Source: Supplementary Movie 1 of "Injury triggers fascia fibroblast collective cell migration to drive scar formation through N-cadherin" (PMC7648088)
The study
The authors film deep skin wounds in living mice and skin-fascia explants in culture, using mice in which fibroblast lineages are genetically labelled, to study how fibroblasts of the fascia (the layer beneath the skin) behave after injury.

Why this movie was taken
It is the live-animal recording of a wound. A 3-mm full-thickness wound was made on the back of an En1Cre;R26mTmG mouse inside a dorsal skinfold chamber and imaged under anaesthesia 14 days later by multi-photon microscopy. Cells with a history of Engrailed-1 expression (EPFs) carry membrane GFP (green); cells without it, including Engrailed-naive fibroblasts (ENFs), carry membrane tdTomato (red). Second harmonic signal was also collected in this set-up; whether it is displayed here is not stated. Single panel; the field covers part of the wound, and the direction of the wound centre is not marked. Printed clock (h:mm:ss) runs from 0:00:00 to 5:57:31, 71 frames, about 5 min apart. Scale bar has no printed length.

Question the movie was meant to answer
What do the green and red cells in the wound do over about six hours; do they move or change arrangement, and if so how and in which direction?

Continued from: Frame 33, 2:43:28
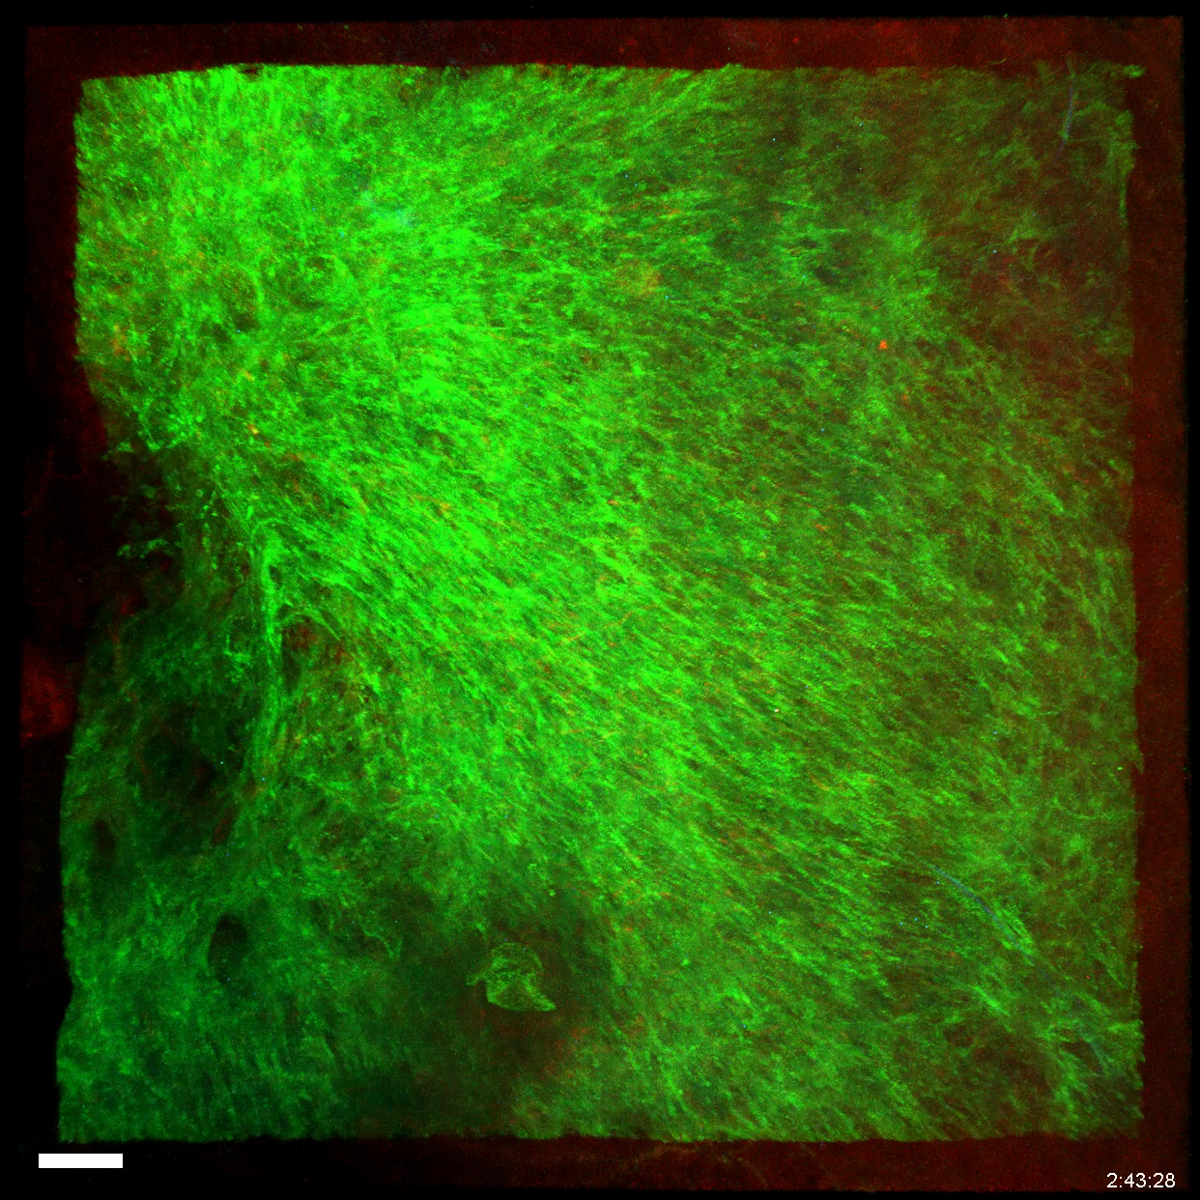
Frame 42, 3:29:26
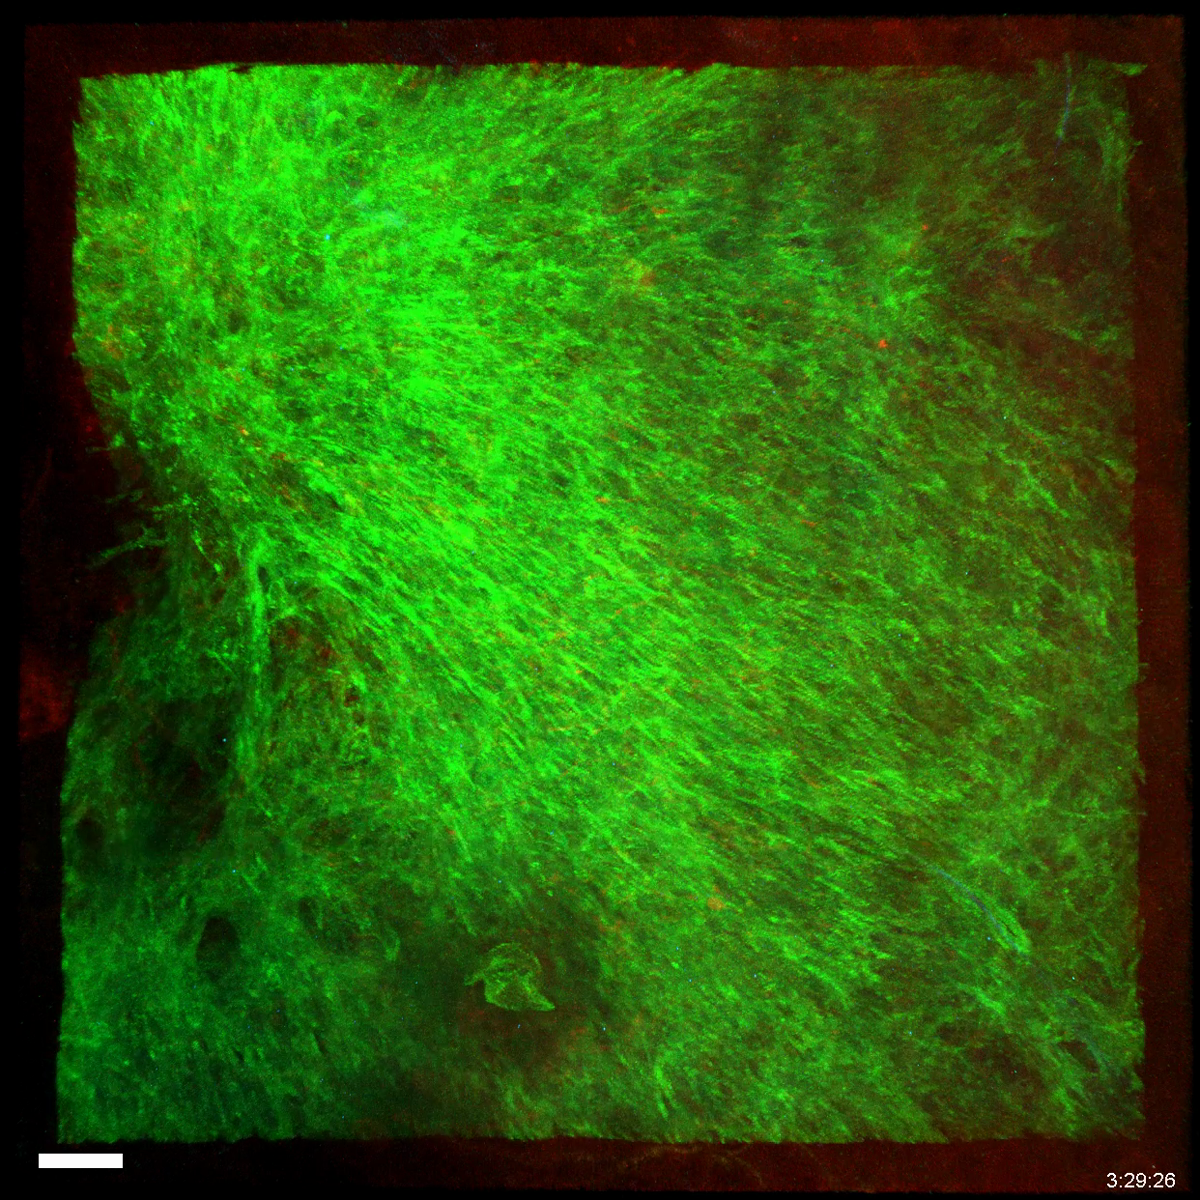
The EPF sheet keeps creeping toward the cell-poor gap at about the same pace, which fits a sustained pull better than a brief settling of the skin. In 46 minutes the margin bundle moves about a seventh of the scale bar and the tdTomato-rich spot behind it about a tenth. EPFs at the far side now advance only about 0.05, slower than before, and some tdTomato landmarks among them stay put. A round, EPF-free opening in the tissue flanking the gap, perhaps a vessel or hair follicle in cross-section, is carried the same way, so the motion extends beyond the margin bundle.

The EPF strand in the gap now extends: its tip advances about a third of the scale bar, twice as far as the margin. This looks like a fibroblast protruding ahead of the sheet, although a change in depth could expose more of it. Protrusion at the edge and bulk movement of the sheet therefore occur side by side.

The EPF-poor pocket widens by about a third as the margin advances. Its tdTomato signal hardly changes while the EPF signal falls, which fits local stretching or thinning of the EPF layer, but this cannot be told from refocusing. Actomyosin tension passed through contacts and matrix is probable, but not shown.

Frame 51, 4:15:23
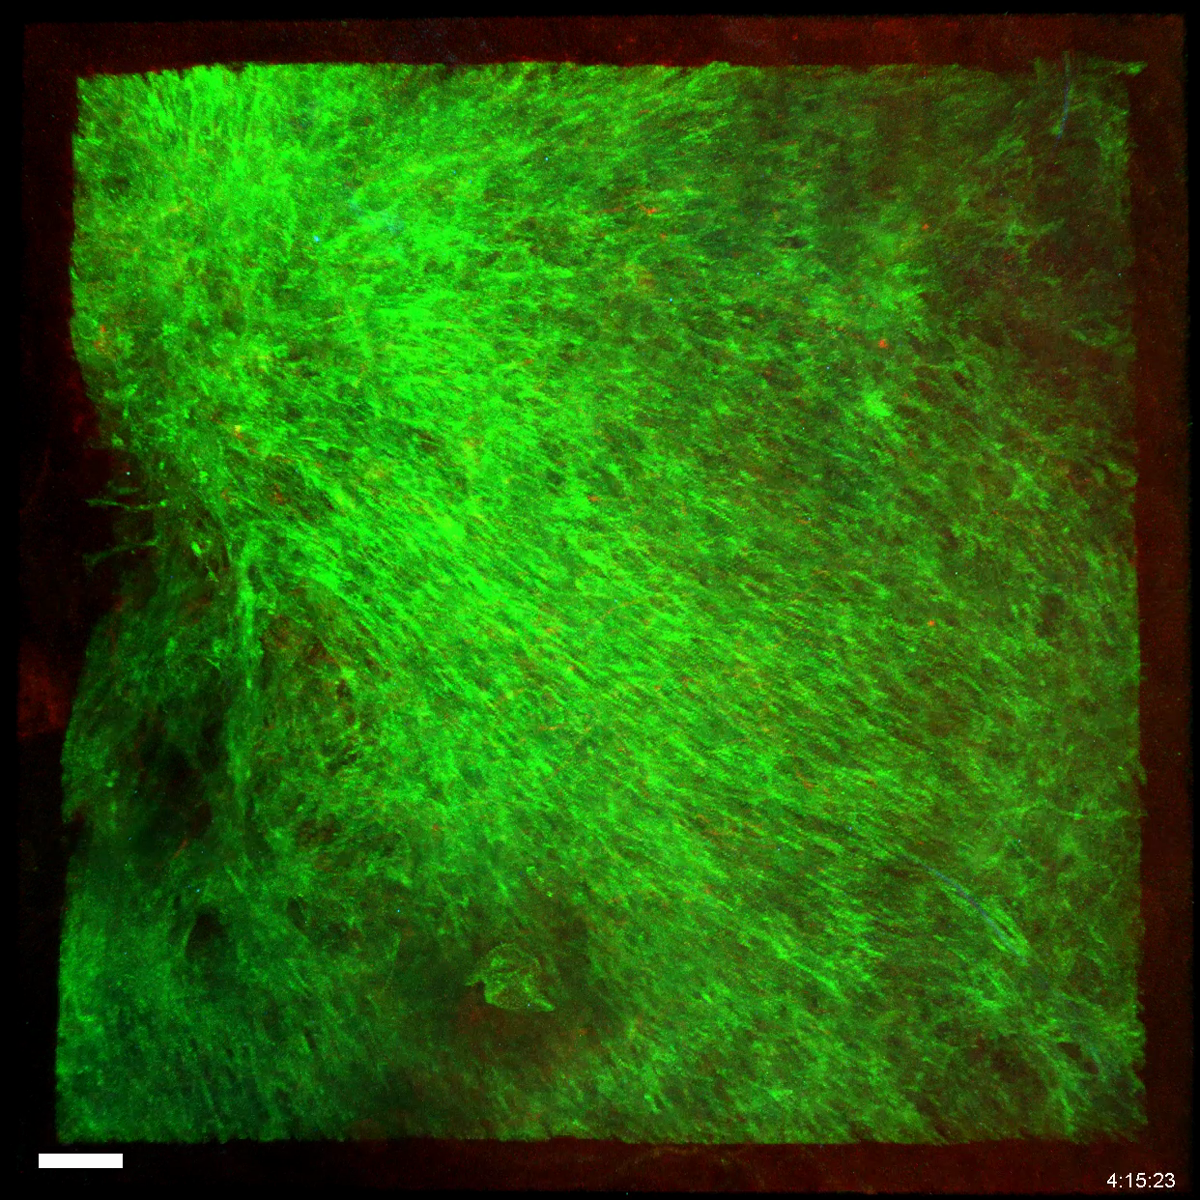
The EPF sheet is still being drawn toward the cell-poor gap, slightly more slowly than before, while single EPFs at its edge change shape. In 46 minutes the margin bundle and the tdTomato-rich spot behind it shift together by about a tenth of the scale bar, as does the round opening in the flanking tissue. EPFs at the far side move only about 0.03 to 0.04, and the tdTomato landmarks among them stay fixed.

A second EPF process grows into the gap beside the first. A short, bright stub at the margin lengthens from frame to frame, meets a fainter strand lying ahead of it at about 4:05, and by 4:15 forms one straight strand with its tip some two thirds of a scale bar beyond the stub's starting point. The margin moves far less, so this is probably active protrusion or the joining of two cells' processes, with a depth change less likely to account for the stepwise growth. Nearby, a spindle-shaped EPF rounds up and keeps a thin tail, as cells do when they release an attachment.

The EPF-poor pocket widens further and the strand arching over it has faded. A distant EPF patch brightens without visible cell arrival, so recruitment is not shown. The streams behind keep their order.

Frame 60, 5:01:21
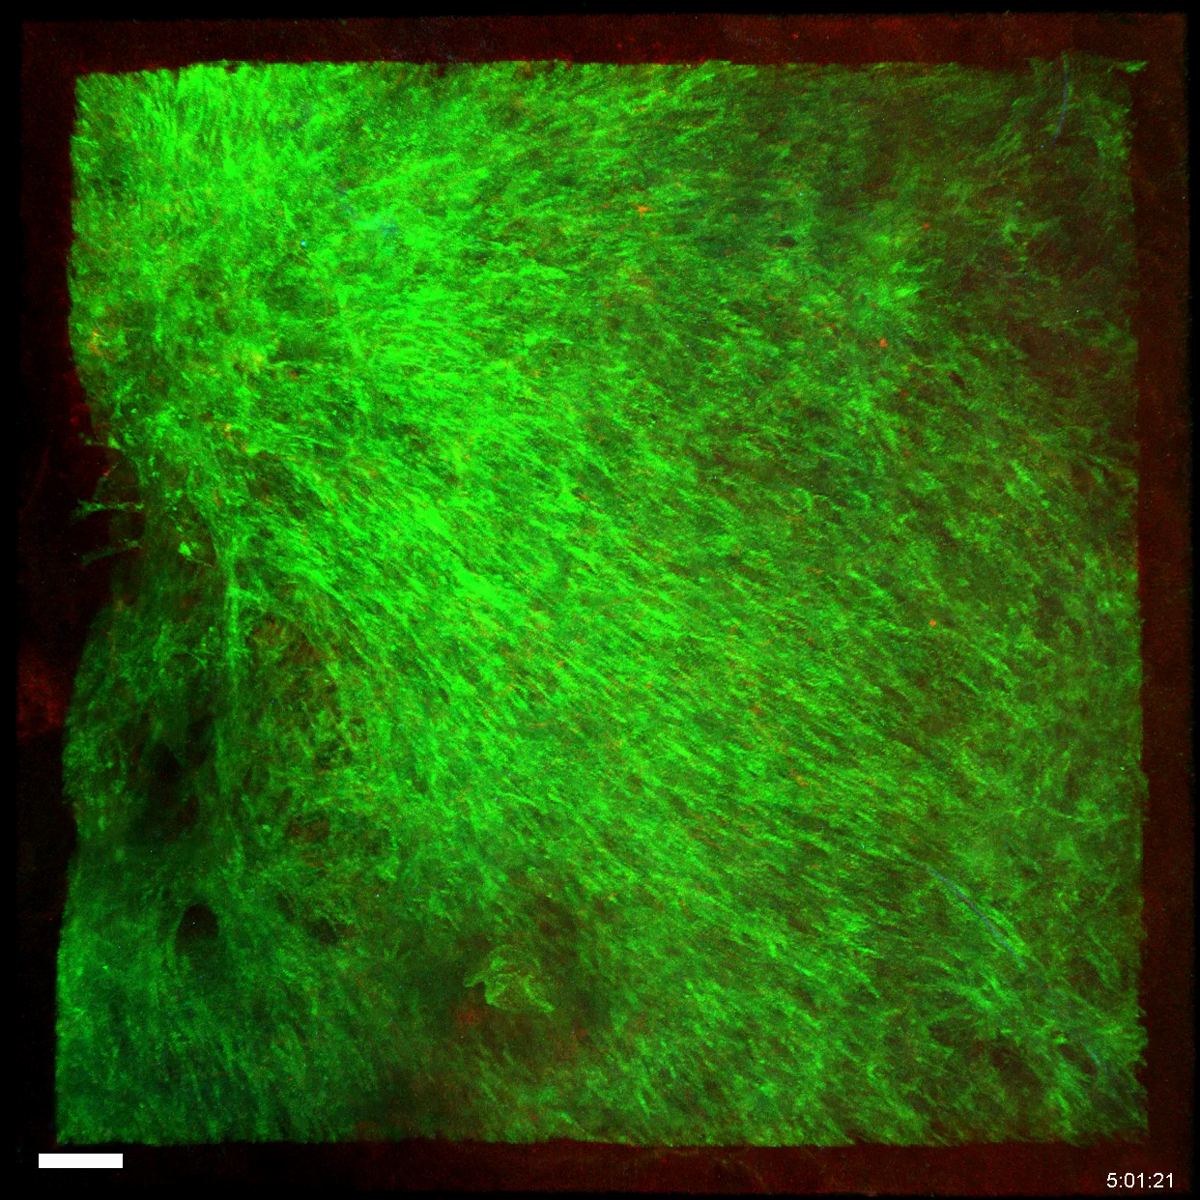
The EPF sheet is still being drawn toward the cell-poor gap after five hours, with no clear slowing at its margin. In 46 minutes the margin bundle and a rounded EPF beside it, which trails a thin tail, move together by about a sixth of the scale bar. The two strands in the gap behave differently: the newer one keeps a branched tip and advances about a fifth, whereas the tip of the older one barely moves and the margin gains on it. They are therefore not simply riding on the sheet.

The pull fades with distance: tissue midway across the field shifts a tenth to a sixth, EPFs at the far side less than a tenth, and some tdTomato spots there not at all. The EPF tissue between must be lengthening slightly along the pull, probably as aligned fibroblasts and matrix are stretched or straightened. The round opening moves obliquely toward the gap from one flank; on the other, EPFs move almost straight, although a small bright landmark moves obliquely toward it. This argues against simple drift, though the force source may lie outside the field.

The EPF-poor pocket behind the margin widens by about 40%, losing EPF signal while its tdTomato signal stays level. Stretching of the EPF layer would explain this, but so could a change in depth.

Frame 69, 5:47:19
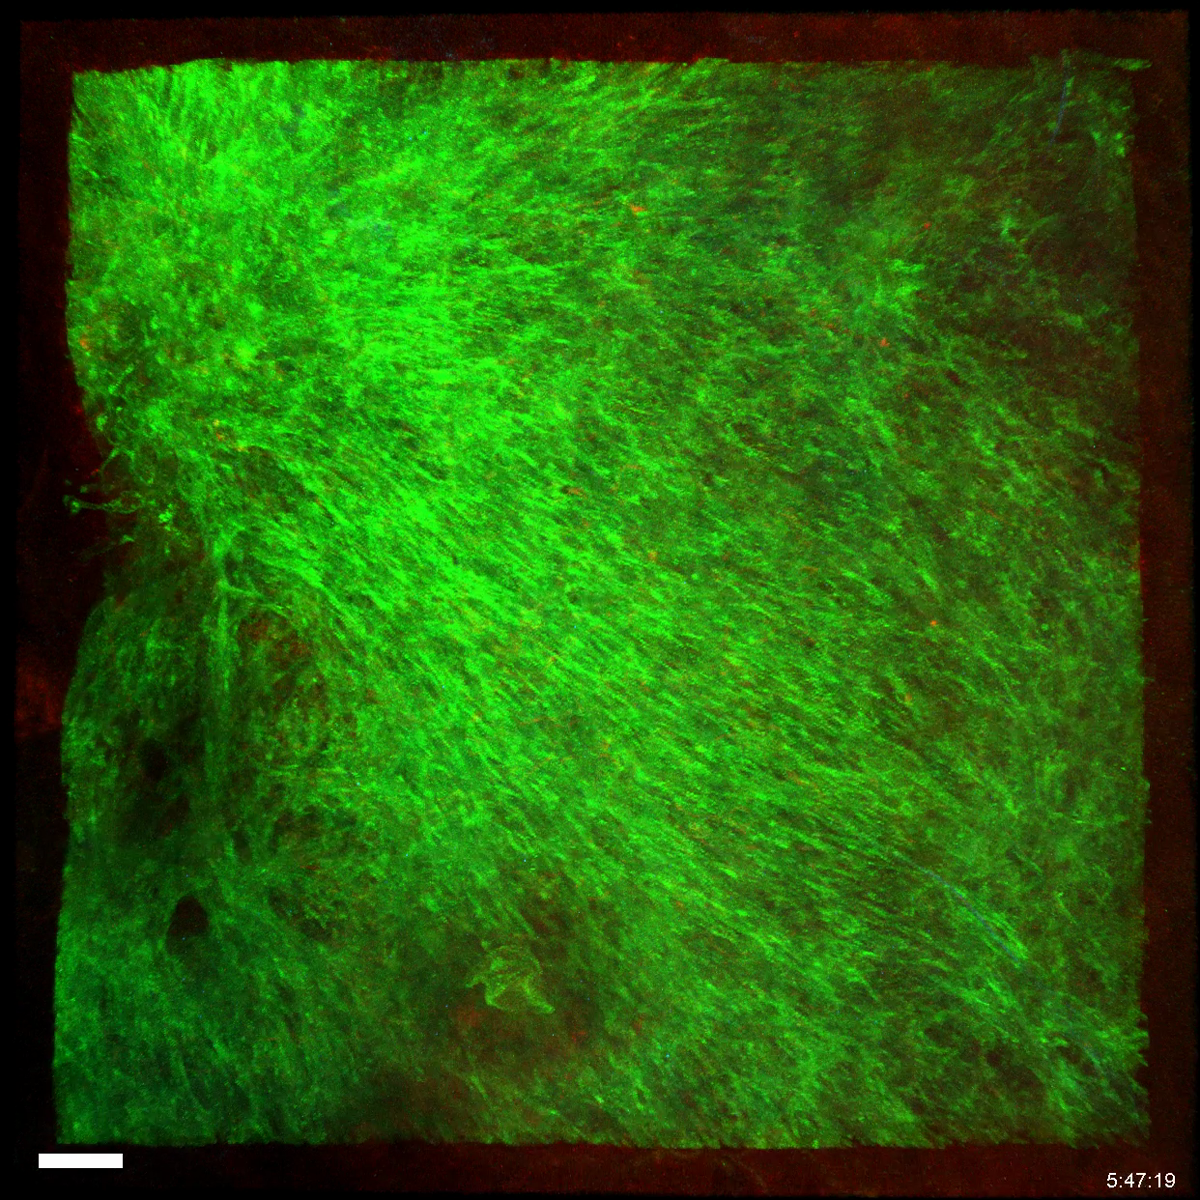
The EPF sheet is still being drawn toward the cell-poor gap near the end of the six hours, so this looks like a sustained pull without a clear endpoint. In 46 minutes the margin bundle and its nearby tdTomato-rich spots move together by about a seventh of the scale bar, and the round opening on the flank by about a tenth. EPFs at the far side have nearly stopped, at about 0.04, and some tdTomato spots among them stay fixed. The EPF-poor pocket travels with the margin, and the aligned streams keep their order. Fibroblasts hauling a shared cell and matrix network, probably by actomyosin contraction, would explain this.

Individual EPFs at the margin are more active. The rounded EPF first stretches into a spindle along the margin, then becomes a knobbly, branched cluster, shifting roughly 0.4 to 0.5 of the scale bar, about three times as far as the bundle and along the edge rather than with it. It could be a cell re-spreading and crawling, or blebbing and breaking up. At the base of the newer strand a round, membrane-outlined body appears at about 5:17 and persists, perhaps a cell body entering the imaged depth. The older strand's tip stays in place and fades, so it is not carried with the sheet.

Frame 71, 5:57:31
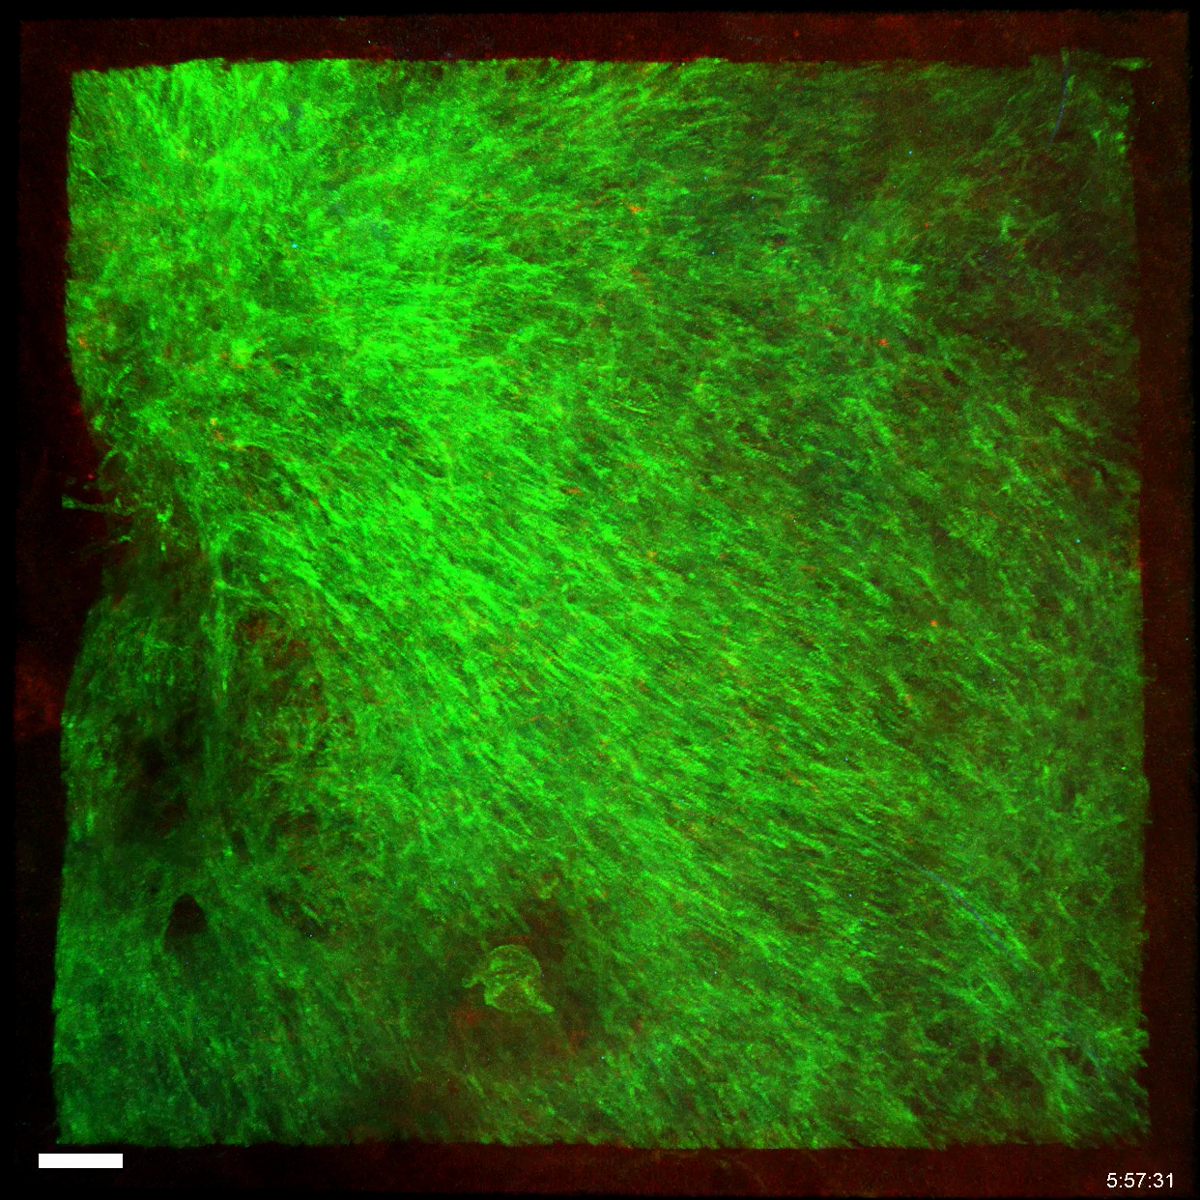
The EPF sheet is still creeping toward the cell-poor gap when the recording ends. In these ten minutes the margin bundle, its nearby tdTomato-rich spot and the newer strand shift by only a few hundredths of the scale bar, while distant EPFs and tdTomato spots hardly move. That is too little to show anything alone, but the margin matches its earlier pace, so its movement shows no sign of ending.

Adding up the intervals, the margin has moved about 1.3 scale bars in six hours, of which nearly 0.2 is shared by all landmarks and is probably drift. Most tdTomato spots near the gap were carried along, while some in the far region stayed fixed as EPFs moved past them. The movie therefore supports collective, directed movement of a connected EPF tissue, with shape change, protrusion and some local crawling by single cells at its edge. Contact-coupled fibroblasts hauling shared matrix is the likely mechanism, but neither contacts nor force is imaged, and whether the gap marks the wound centre remains unknown.

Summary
Two weeks after injury, EPFs fill this part of the wound as dense, aligned streams. EPFs are the main scar-forming lineage in other work on back skin. From 0:00:00 to 5:57:31 they creep toward a cell-poor gap as a connected tissue, and the gap's visible area shrinks by about two thirds. The margin bundle advances about 1.3 scale bars. Nearly 0.2 of this, mostly in the first hour, is shared by all landmarks and is probably drift; without it the margin moves about 0.24 scale bar per hour at first and then a nearly steady 0.18. EPFs farthest from the gap move about 0.5 to 0.7 in total and almost stop by the end. tdTomato-rich spots near the margin travel with the EPFs, but some far from it stay fixed while EPFs slide past. The streams keep their order. At the gap's edge, single EPFs also extend and withdraw processes, round up and re-elongate. In other work, fascia EPFs move collectively toward wound centres and need N-cadherin and connexin43 to do so (PMC10461395). Pulling through contacts and shared matrix would explain this sheet too, but contacts, matrix and force are not shown. Changes in brightness are unreliable evidence of recruitment.

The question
Partly answered. The EPFs move collectively toward the cell-poor gap. Comparing 0:00:00, 2:43:28 and 5:57:31 shows the margin advancing. From 1:11:31 to 5:57:31 the opening on one flank approaches obliquely, EPFs on the other move almost straight, and fixed tdTomato spots hardly move, which argues against simple drift. tdTomato cells behave in at least two ways: carried with the EPFs, or left behind. A branched tdTomato cell toward the far region moves faster than the EPFs around it, about 0.8 against 0.5 scale bar after 1:11:31, so it may be crawling. Overall alignment persists, although the tissue deforms locally. The movie does not establish that the gap is the wound centre, that the moving tdTomato cells are ENFs, or whether the EPFs crawl or are hauled by contraction. Within the dense streams single cells cannot be followed, so individual movement there could be missed.

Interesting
First, EPF movement fades with distance from the gap, and the far EPFs slow while the margin does not, so the tissue between lengthens by roughly a tenth. I am confident of the gradient, not of where the pull arises. Laser cuts at different distances, with recoil measurement and second-harmonic strain maps, would locate the tension.

Second, EPFs slide past some fixed tdTomato spots and a folded GFP-outlined body, which moves only about 0.2 scale bar. I am confident of the sliding. The fixed structures may lie in another layer or be an anchored appendage remnant; Engrailed-lineage epidermis could also carry GFP. Depth-resolved tracking with keratin, CD31 and CD45 staining would test this.

Third, processes at the gap's edge lengthen and retract independently of the sheet, most clearly from 3:29 to 4:15, and a rounded EPF re-elongates and shifts along the edge after 5:01. I am fairly sure of the shape changes, less so that depth plays no part. Sparse labelling, with N-cadherin or myosin blocked, would show whether these cells lead the sheet or only follow it.

Fourth, an EPF-poor pocket behind the margin bundle roughly doubles in area from 2:43 to 5:01 and persists. It could be stretched tissue, a vessel or an immune cluster. I am moderately sure of the widening; depth-resolved stacks and a vascular dye would distinguish these.

